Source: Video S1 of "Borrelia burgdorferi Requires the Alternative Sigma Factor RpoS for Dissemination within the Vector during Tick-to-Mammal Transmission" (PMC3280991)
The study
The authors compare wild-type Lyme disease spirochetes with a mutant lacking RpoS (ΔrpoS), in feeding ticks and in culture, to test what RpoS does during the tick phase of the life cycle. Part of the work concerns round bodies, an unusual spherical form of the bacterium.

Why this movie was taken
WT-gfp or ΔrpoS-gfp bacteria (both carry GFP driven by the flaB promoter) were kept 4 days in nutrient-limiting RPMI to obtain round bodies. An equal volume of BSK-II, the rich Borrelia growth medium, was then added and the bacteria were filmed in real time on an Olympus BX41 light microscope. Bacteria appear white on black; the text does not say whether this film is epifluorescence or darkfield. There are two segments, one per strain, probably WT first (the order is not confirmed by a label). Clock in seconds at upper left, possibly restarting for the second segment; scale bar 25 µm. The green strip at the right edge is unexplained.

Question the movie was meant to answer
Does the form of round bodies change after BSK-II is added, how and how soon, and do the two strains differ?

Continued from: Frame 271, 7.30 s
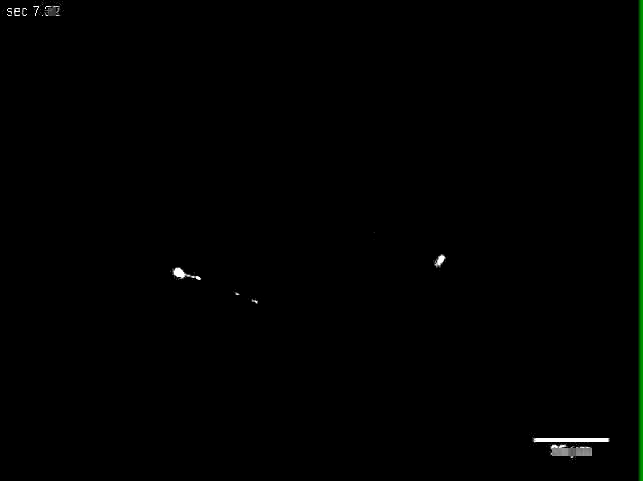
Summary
A round body appears to store a spirochete's protoplasmic cylinder and periplasmic flagella in folded form inside a distended outer membrane; cylinder folding is known from electron microscopy elsewhere (PMC4339653) and is not resolved here. The wild-type cell begins as a compact sphere with a tapered knob (0.00 s). BSK-II is added at about 1.5 s on the movie's clock with no visible effect. The cell becomes oval by 2.69 s (5.76 s on the clock), then its blunt end runs away from a fixed tip at up to about 110 µm per second (2.74-2.80 s, about 5.9-6.0 s on the clock). By about 6.4 s on the clock it is a thread with beads and a hooked end, spanning about 46 µm. It stays extended without visible beating until the segment ends before 5.03 s.

Three Δ*rpoS* round bodies stay compact before BSK-II arrives at about 1.3 s on their own clock. Inflow sweeps one away (5.93 s) without a lasting thread. The other two stay closed until about 6.6 s on the clock (7.13 s). One then puts out a thread within about 0.3 s, but keeps a smaller bright body (7.30 s). Opening this abrupt probably releases existing structures rather than building new ones.

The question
Partly answered. Round bodies of both strains change form within seconds of BSK-II: about 4.2 s after addition in the one wild-type cell and about 5.5 s in one mutant cell. Each change takes under a second once it starts. RpoS therefore seems unnecessary for rounding up or for at least partial opening. In other work, an *rpoS* null mutant was reported to form round bodies more often under starvation without losing viability (PMC4570706); this movie cannot test how often.

The wild-type cell looks more fully extended, but one cell against one partly opened mutant, in a recording that ends soon after opening, cannot establish a strain difference, and the 1.3 s gap in delay may only reflect mixing. Without a control addition, the movie cannot separate nutrients from osmotic change or flow. Restored motility and viability are not shown.

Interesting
1. Opening is delayed, then sudden. The wild-type cell opens while its tip stays fixed, and two mutant cells change within the same quarter second after being nudged. This could reflect a mechanical or osmotic threshold, or fluid drag pulling stored cylinder out of a stuck cell. I am fairly confident of the abruptness, but not of the trigger. Adding RPMI alone, osmotically matched nutrient-free buffer, or BSK-II without flow would separate the causes; a translation inhibitor would test the need for synthesis.

2. Opened structures keep bright beads (4.75 s) or a bright body (7.30 s), and they span about 46 µm in wild type and 28 µm in the mutant, against 10-20 µm for a usual spirochete (PMC5595309). Unfolding may be incomplete, as in the partly folded blebs described elsewhere (PMC4339653), and a round body may hold undivided or multiple cells. Confidence is good for the spans, moderate for continuity in wild type and low in the mutant. Membrane and DNA dyes with electron microscopy of the same cells would show this.

3. The extended wild-type cell shows no travelling wave for about 4 s on the clock, so regaining length may precede regaining motility. Adhesion or poor sampling could also explain it, so confidence is low. High-speed imaging on non-stick glass, longer filming, a proton-gradient uncoupler and *flaB* mutants would test whether flagella contribute to opening or resume afterwards.

